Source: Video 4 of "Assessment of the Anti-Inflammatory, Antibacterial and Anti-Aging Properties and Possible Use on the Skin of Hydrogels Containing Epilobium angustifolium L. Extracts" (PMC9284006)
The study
The authors make hydroxyethyl cellulose hydrogels containing dry Epilobium angustifolium extracts prepared with 70% ethanol, 70% isopropanol or water, and test their biological activity and skin permeation. One test is a scratch assay on cultured primary human dermal fibroblasts.

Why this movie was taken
It is one of four scratch-assay movies (untreated control and three hydrogels). By file order and the supplementary list this one is HEa-WA, the water-extract hydrogel, used at 0.2% (100 µg/ml extract); no label in the frames confirms the treatment, and the main text numbers the movies differently. Cells were grown for about 48 h, scratched with a 200 µl pipette tip, washed and treated. Single panel, greyscale transmitted light, no fluorescent marker. The paper gives one image every 30 min for 12 h; the printed clock runs from 15:25:35 to 03:25:33 the next day. Scale bar 500 µm.

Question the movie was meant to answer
Do the fibroblasts move into the scratched area during treatment, and if so how much and how fast?

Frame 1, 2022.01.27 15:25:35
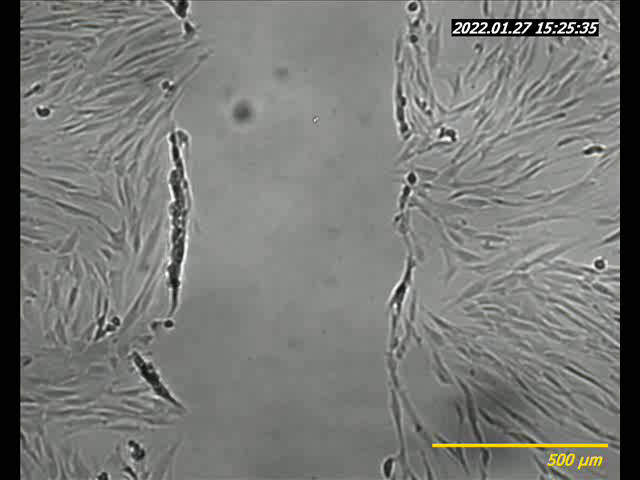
Dermal fibroblasts are the skin's matrix-making cells; in a wound they crawl into the defect, proliferate and lay down collagen. Here they form a near-confluent sheet of long spindle-shaped cells, aligned in local streams because crowded neighbours steer one another. The scratch removes that constraint on one side. From other work, freed edge cells polarise within hours: Rac-driven actin pushes out a lamellipodium, new integrin adhesions grip the substrate, and myosin pulls the rear along. Fibroblasts lack the tight junctions of epithelia, so they usually enter a gap as loosely associated individuals. The movie asks how far and how fast they do so, probably in the water-extract hydrogel; over 12 h, migration should outweigh division.

At this moment the system is freshly wounded and no invasion has begun. The cell-free lane is about 600 µm wide, with no attached cells inside it. Along both margins the tip has peeled and rolled the sheet into dense, dark cords of compacted cells, probably including damaged ones, and some edge fibroblasts lie stretched parallel to the cut. Behind them the cells remain spread and elongated, many on the far side from the thickest cord pointing toward the gap. A few rounded, refractile cells could be dying, detached or in mitosis.

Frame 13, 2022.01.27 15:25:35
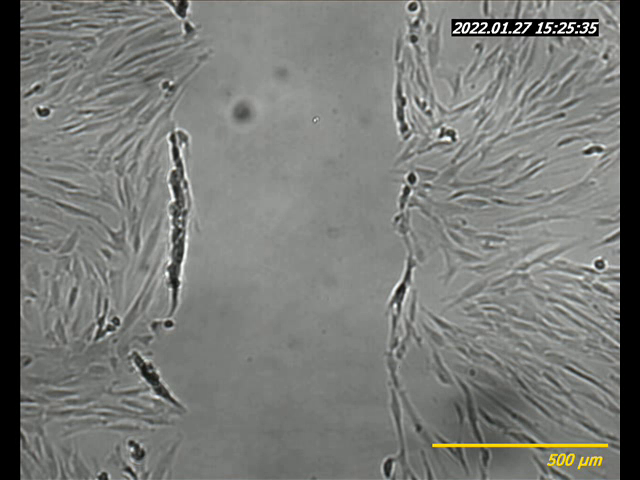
The fibroblasts have not changed, because no biological time has passed: the printed clock still reads 15:25:35, and every cell, including the compacted cords and the rounded cells, keeps its position and outline. The slight sharpening of fine texture comes from video compression. This stillness therefore says nothing about a lag before migration or about any effect of the treatment.

It does confirm the starting state. The lane remains about 600 µm wide and free of attached cells, and no edge cell has extended a protrusion into it. From other work, wounded edges begin signalling within seconds to minutes, through calcium waves and ATP released from damaged cells, before lamellipodia become obvious, but unlabelled transmitted light would not show that. Invasion should be measured from these margins, treating the cords separately, since their later loosening or detachment could shift the apparent edge without any crawling.

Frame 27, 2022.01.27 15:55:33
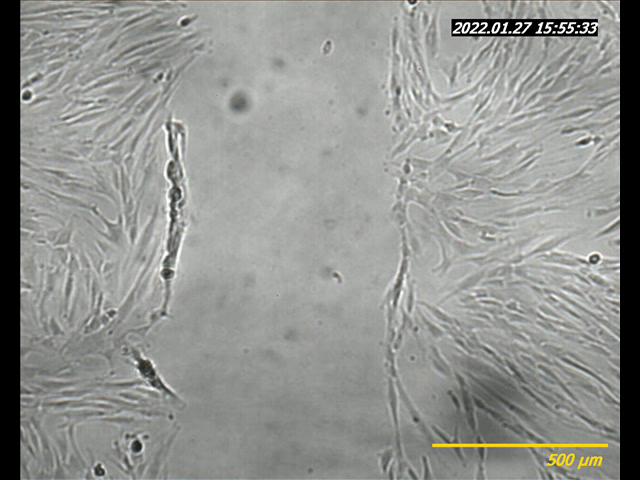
The wounded margin is relaxing before it invades. Over these 30 min, the compacted cords loosen: those on the right lose most of their dark, bright-rimmed thickness and flatten into thin strands along the cut. The long left cord thins and resolves into rounded bodies joined by strands, while the shorter one below it draws into a compact centre with fine tails. Some peeled fibroblasts are probably re-anchoring through integrins and spreading again, which suggests that not all were fatally damaged. Loss of dead or loosely held cells could also thin the cords, and a slight focus change may exaggerate the effect.

No fibroblast has clearly crawled into the lane, which is still about 600 µm wide. Both margins and cells deep in the sheet move together by about 28 µm, so this is field drift, not migration. The small bodies in the lane are rounded and unspread, probably floating debris or detached cells. From other work, wounded dermal fibroblast layers also show viable cells pushed up at the edge that later reattach and migrate [PMC7529912], so adhesion repair and polarisation fit, but nothing yet bears on treatment.

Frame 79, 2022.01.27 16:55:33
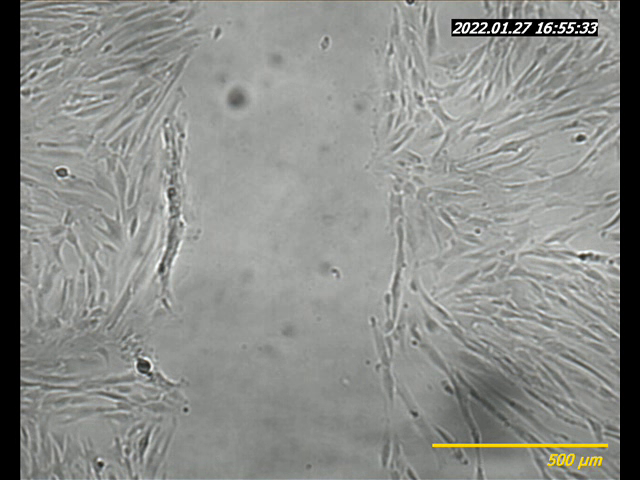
The fibroblasts now begin entering the wound from both sides, mainly as single cells. Around mid-height on the right margin, short spindle cells fan out and their tips reach about 50-60 µm past the former edge. Lower down, a small dark tip emerges beside the edge strand and then lengthens into a slender cell. On the opposite side, a thin process in the lower left extends about 40-50 µm, and at the top a compact oval cell appears just beyond the left edge by 16:25, then shifts roughly 35 µm further out. Shared drift is only about 13 µm, so these advances are probably real, driven by actin protrusion and new adhesions. Only the margin beneath the long cord hardly moves, and most of the lane remains empty.

The left cords continue to loosen. The long one loses its thick, bright-rimmed profile and most of its rounded bodies, while the short one becomes granular, then leaves one rounded, refractile cell with thin tails. Respreading fits, although some cells may be dying. Within the sheet, a rounded cell near the lower left flattens, while another appears rounded farther up; mitosis or transient detachment could explain either. Without the control, early entry cannot be credited to the hydrogel.

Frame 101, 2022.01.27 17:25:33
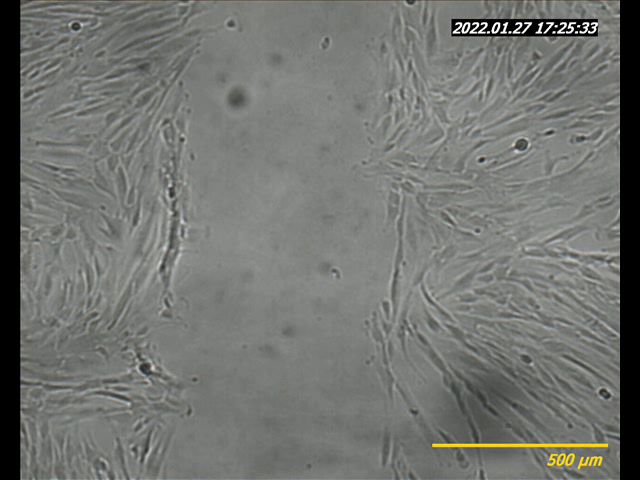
The fibroblasts keep polarising into the wound, but slowly and unevenly. At mid-height on the right margin, small edge cells that were clustered now lie elongated across the edge, and their thin leading tips reach roughly 10-20 µm further into the lane. Little shared drift is evident, so this probably reflects crawling by protrusion and adhesion. On the left, processes below the long cord reach slightly outward, while the cord itself stays put and may still hold back cells behind it. The rounded cell in the short cord becomes flatter and less refractile, consistent with respreading.

Within the right-hand sheet, a thickened spindle cell rounds into a bright-rimmed sphere while a thin line persists along its former axis. Mitotic rounding is likely, with retraction fibres left behind. A two-lobed body near the lower right could be a dividing pair, and the rounded cell in the left sheet is no longer visible, having flattened or detached. Without visible chromosomes, death remains possible. Most of the lane is still empty.

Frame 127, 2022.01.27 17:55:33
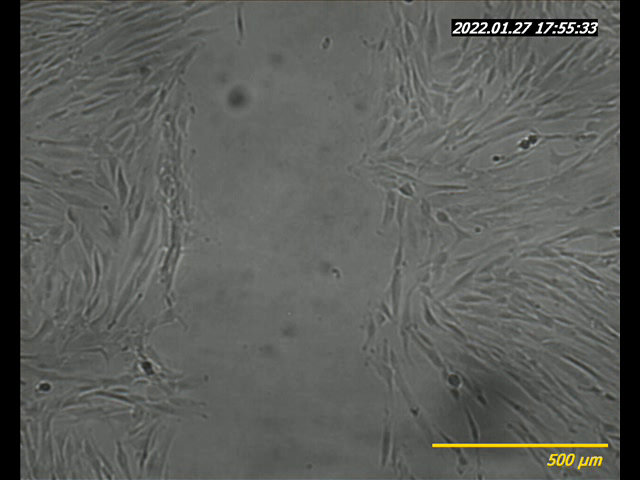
The fibroblasts are now both dividing and invading. The cell that had rounded up in the right sheet has become two touching round bodies on its former axis, with a fine process still attached. Mitotic rounding followed by cytokinesis is now the best explanation, though blebbing death is not fully excluded. Other cells have rounded in the lower right and lower left sheets and may be entering mitosis. The two-lobed body near the lower right is gone, probably as daughters respreading, although it could have detached.

Invasion continues at both margins. Processes in the lower left reach about 30-45 µm further into the lane, and the faint mid-height tip on the right advances roughly 30 µm, with little shared drift. At the top of the lane, the compact cell that left the upper-left edge has elongated into a slender spindle, so it has regained firm adhesion within the wound. The left cord's beaded bodies flatten into strands, consistent with continuing re-adhesion, yet the margin beneath it barely advances and most of the lane stays empty.

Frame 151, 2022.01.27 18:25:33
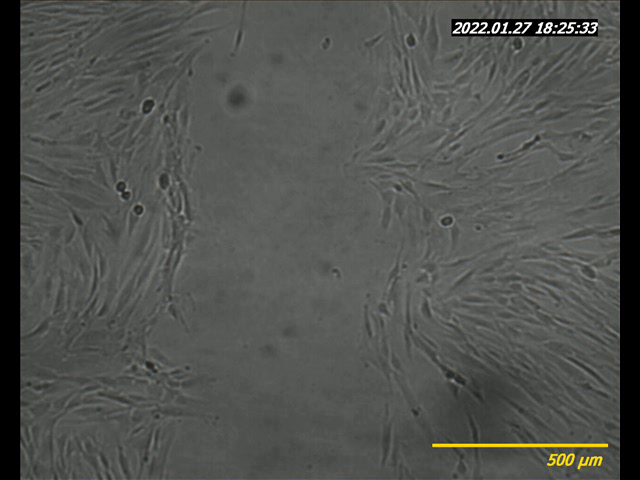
The fibroblasts are dividing in a small burst while edge cells keep crawling. In the right sheet, the touching pair has become an elongated body stretched along the old axis. Daughters respreading explains this better than blebbing death. The sphere in the lower right sheet is now a flatter, two-lobed body, consistent with the same sequence, and the thickened cell near mid-height has fully rounded. In the left sheet, two neighbouring dark spindle cells have given way to a touching doublet and a single sphere, probably mitotic, with more rounded cells along both sheets. About 3 h after wounding is probably too soon for resting cells to have re-entered the cycle, so these were likely already in late cycle.

Invasion continues with little drift. The lone spindle cell at the top advances about 40 µm, mostly along the lane, trailing a long tail. Lower-left processes gain about 30 µm and the mid-right tip about 15-20 µm. The left cord opens into separate strands but advances little, so most of the lane stays empty.

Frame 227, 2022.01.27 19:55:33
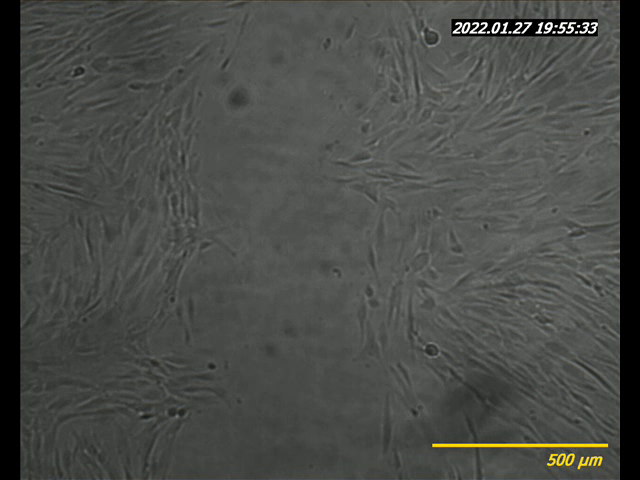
The left cord has largely stopped acting as a barrier and is now supplying migrating cells. Its beaded, compacted bodies have become a looser band of separate spindles, consistent with continuing re-adhesion, and from 18:55 thin processes leave it midway along, the curved one reaching roughly 100 µm into the lane by 19:55. Opposite, the mid-right tip gains about 30-40 µm in 90 min, with negligible drift. The lone spindle at the top crawls about 65-75 µm, partly back toward the left sheet, so its guidance is loose. The lane has narrowed to about 380 µm between the mid-right tip and the sheet opposite, but invasion remains patchy.

Division adds cells behind these fronts and inside one of them. In the mid-right group a sphere at 18:55 gives way by 19:25 to two short spindles. In the left sheet, a dark spindle rounds up, then elongates again on its former axis. Two spheres appear in the lower left by 19:25; by 19:55 one is a touching doublet and the other a flatter, elongated body, strengthening mitosis over death. The earlier spheres have gone, probably respread, while new ones appear in both sheets. Division still probably contributes less to closure than crawling.

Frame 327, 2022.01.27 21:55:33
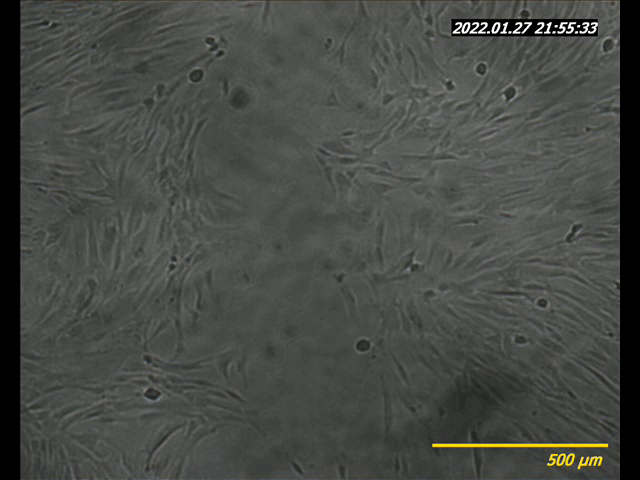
Both sheets are now feeding cells into the wound. The mid-right group pauses until 20:25, then resumes, gaining about 50 µm over 2 h, and forks at its front. Lower-left processes gain roughly 50-100 µm, and opposite the mid-right group spindles fan out of the former left cord, their longest thin processes reaching about 150-200 µm beyond the original cut. At the mid-right level the lane narrows from about 380 to 310 µm, with little shared drift. A small dark body at the lower-left front spreads into a spindle lying across the stream, then branches into curved profiles. It was probably a loosely attached cell regaining adhesion, so not all such bodies were debris.

Proliferation accompanies this advance. The upper-right sphere becomes a doublet by 20:25, then disappears as a pair, supporting mitosis. About ten rounded or two-lobed cells are now visible, more than before. They include a right-edge spindle that rounded in place, which probably pauses its crawling while it divides. Some rounding could still be stress or death, and treatment effects remain untestable without the control.

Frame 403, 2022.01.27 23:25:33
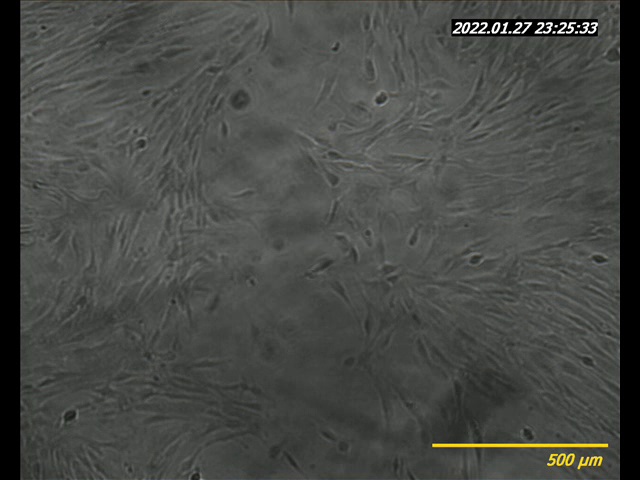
The fibroblasts are converting division into new migrating cells, and the wound is being filled more quickly. The round cell at the lower-right edge becomes a smaller, elongated body by 22:25, then spindle cells occupy the spot. The upper-left sphere turns into a doublet, lengthens and merges with its stream, and the upper-right spheres give way to dark spindles. This is best read as mitosis followed by respreading and realignment with neighbours. Few round cells remain at 22:55, yet by 23:25 at least six have appeared elsewhere, so division comes as scattered, short events.

Crawling still does most of the closing. The mid-right tip gains about 55 µm across the lane in 90 min, faster than its earlier 25 µm/h, although a thin process can outrun its cell body. Below it, where a small dark body sat, a spindle with a broad, ragged front points into the gap, probably led by a lamellipodium. Opposite, a pale curved cell has left the left margin and lies beyond it. At this level about 250 µm separates the right tip from the left sheet, and the lower lane stays wider.

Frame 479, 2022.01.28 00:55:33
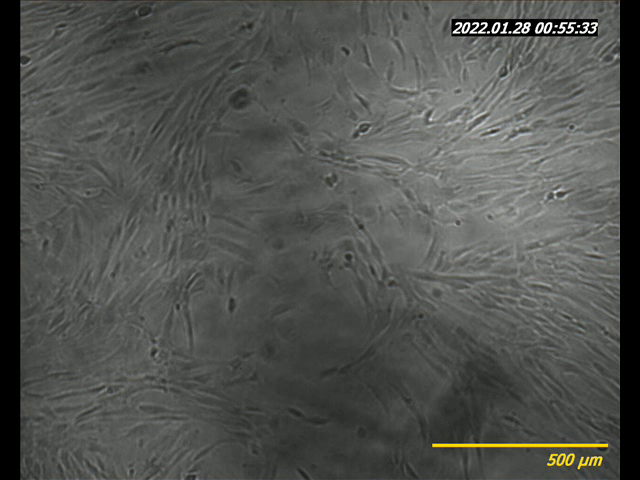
The fibroblasts are dividing in a wave that has reached the invasion front, and the leading group on the right pauses. By 23:55 four round bodies sit among its spindles. By 00:25 some are doublets, and by 00:55 most have respread while one lobed body remains. The foremost tip gains only about 10-20 µm in 90 min, so its earlier faster pace did not last. From other work, cells dismantle their focal adhesions as they enter mitosis [PMC9106588], which could explain the stall, but this tip also paused at 19:25-20:25 without rounding at its front.

In the right sheet, two dark cells become doublets by 23:55 and spindles by 00:25, and two later spheres give way to paired spindles within 30 min. This strongly favours mitosis over death. Near the lower-right front, a sphere seen at 00:25 is smaller and lobed by 00:55, consistent with division; the spindle with the ragged front beside it has contracted and turned granular, so it could be respreading or dying.

Elsewhere crawling continues: the pale curved cell from the left margin advances roughly 70 µm, and slender spindles from both sides extend into the lower lane. Around mid-height the lane narrows to about 150-200 µm in places, but remains open.

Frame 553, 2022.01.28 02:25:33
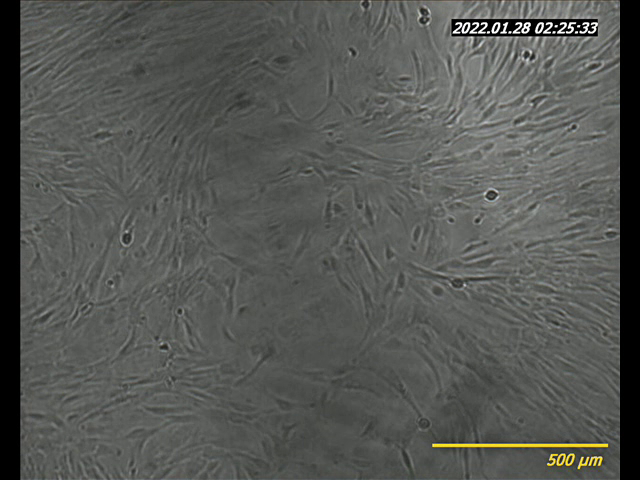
The fibroblasts from the two sides are now meeting inside the wound, while division continues in the invading group. From 01:55 the pale cell that left the left margin lies end to end with spindles of the right-hand front, and by 02:25 this chain ends about 120 µm from the left sheet. Higher in the lane, a concave, bow-shaped process links two invading cells at 01:55 and still does at 02:25; it is probably held taut by actomyosin between separated adhesions. Its left-hand cell lay beside the right-hand group at 00:55, so the bow spans open lane without clearly joining the sheets. The right-hand front itself gains roughly 50 µm in 90 min, with little drift, so crawling resumes after the pause. In the lower left, a long spindle reaches diagonally into the lane. Gaps of about 150-250 µm remain from mid-height down.

At that front, a sphere seen at 01:55 gives way by 02:25 to two small, elongated bodies, probably daughters respreading within the wound. The right-sheet doublet elongates by 01:25. Short dark bodies replace the granular patch near the lower-right front, favouring respreading over death there. Fresh rounding continues: a lower-right invading spindle becomes a sphere still attached to a thin process, and a doublet forms at the top.

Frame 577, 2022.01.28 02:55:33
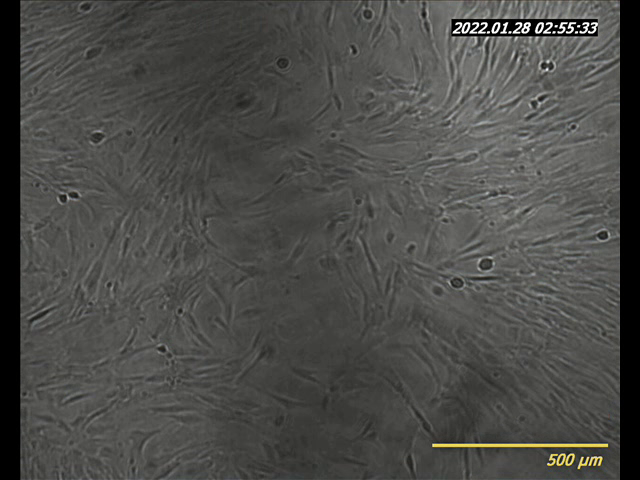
The bow-shaped link in the upper lane has let go, so contact between invading fibroblasts is still provisional. Its middle has vanished, while slender spindles remain at both ends, so retraction of the shared process fits better than loss of a cell; tension cannot be measured here. The dark cell that has rounded up in place lies about 120 µm away toward the top of the lane and was not an anchor of the link. At mid-height the chain of spindles from the right-hand front now ends only about 40-70 µm from the left sheet. In the lower lane, spindles from the left end close to a small dark body and faint processes from the right, so crossing may be starting there. The pocket below the chain stays roughly 200-250 µm wide, its front barely advanced.

Division and respreading remain brisk. The tethered lower-right sphere has become a long spindle on the same axis, with two thickenings that may be end-to-end daughters, though respreading without division is possible. The top doublet has thinned into a spindle, while new doublets in both sheets and several new spheres keep the mitosis reading strongest.

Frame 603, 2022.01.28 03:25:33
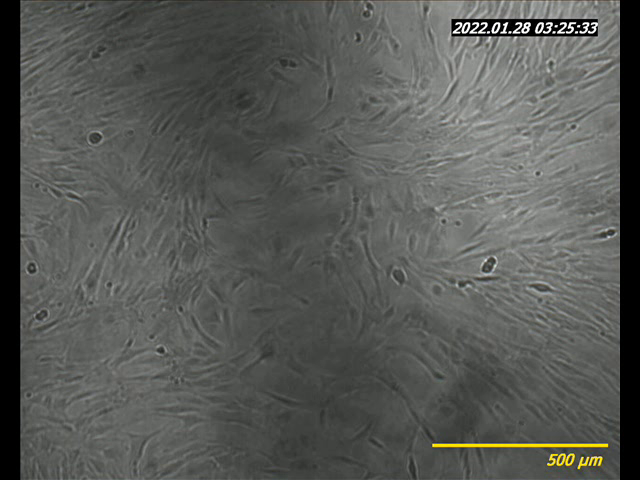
The fibroblasts end the 12 h still dividing and filling the wound, without closing it. The rounded cell at the top of the lane has become a two-lobed body, so its rounding was probably mitotic. In the right sheet, one sphere is now constricted into two lobes and another, near the edge of view, has become a lengthening pair, as cytokinesis would produce. Earlier doublets in both sheets have thinned into spindles or flattened, probably daughters restoring adhesions, while a cell at the right front is newly rounding.

Crawling continues: the mid-height chain of spindles ends almost at the left sheet, the nearest the wound comes to being bridged. Below mid-height, a slender spindle from the left ends about 120 µm from the right-hand group, but a wider pocket persists above it. From about 550-600 µm, the lane has narrowed to roughly 100-280 µm in most places, a combined advance near 25-40 µm/h, with division replenishing cells behind and within the fronts. Little of that closure falls in the last 2.5 h, when scattered cells fill the lane more than its borders advance, though poor contrast limits this comparison. Any hydrogel effect requires comparison with the control.

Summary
Dermal fibroblasts close a gap mainly by crawling as loosely connected single cells: actin probably pushes the front, integrins grip and myosin pulls the rear, though none of these is labelled. At 15:25 the scratch left a cell-free lane about 550-600 µm wide, with peeled cells compacted into marginal cords. By 15:55 the cords were loosening, and by 16:55 the first cells and processes had entered from both sides. Likely mitoses, seen as rounding, doublets and then paired spindles, were evident from 17:55 and recurred to the end. By 19:55 the long left cord had opened into separate spindles and processes from it reached into the lane, about 380-400 µm wide at mid-height. The leading right-hand group slowed around 00:55 as cells within it divided. From 01:55 a cell from the left margin lay end to end with the right-hand front. A bow-shaped link between two invading cells, present at 01:55 and 02:25, was gone by 02:55. At 03:25 scattered spindles occupied much of the lane, leaving gaps of roughly 100-280 µm in most places.

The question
Yes, the fibroblasts move into the scratch, but they do not close it within 12 h. The median widest gap falls from about 550 to 165 µm, a combined 32 µm/h or roughly 16 µm/h per margin. The pace is uneven: about 18 µm/h in the first 3 h, near 50 µm/h from 18:25 to 00:55, and little resolved change afterward. Published dermal fibroblast wounds average 27 µm/h, slowest in the first 4 h [PMC7529912]. The 15:25, 18:25, 00:55 and 03:25 frames show this best. The movie answers clearly whether cells enter and only partly how much and how fast: late fronts are sparse and low in contrast, tips outrun cell bodies, and division adds cells. It does not show a hydrogel effect. The three companion movies, which should include the control, lose a similar 370-390 µm by the same measure over about 12 h; their smaller final gaps follow from narrower scratches. With one field per condition and treatments inferred from file order, a modest effect cannot be excluded.

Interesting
First, the peeled left cord becomes spindle cells between 15:25 and 19:55, while that margin lags. Scraped cells may survive, respread and delay closure; viable pushed-up cells that reattach are known from other fibroblast wounds [PMC7529912]. I am fairly confident of respreading, less of the delay. Propidium iodide with cell tracking, comparing corded with clean margins, would test both.

Second, fibroblasts round up and probably divide within the invading group, once at 18:55 and most clearly from 23:55 to 00:55, when its advance slows. Division may both supply cells and interrupt crawling. Mitosis is likely; the causal link is a guess, weakened because the same tip also paused at 19:25-20:25 with no rounding at its front. A histone reporter, with tracking and a proliferation block, would separate migration from division.

Third, by 19:55 invasion had reached about 170 µm where streams already pointed into the gap, at mid-right and lower left, against about 40 µm for the main edge of the corded left margin, where cells lay parallel to the cut. Sheet alignment may set where invasion starts. Confidence is low, since the cord confounds this; scratching aligned cultures along or across their axis would test it.

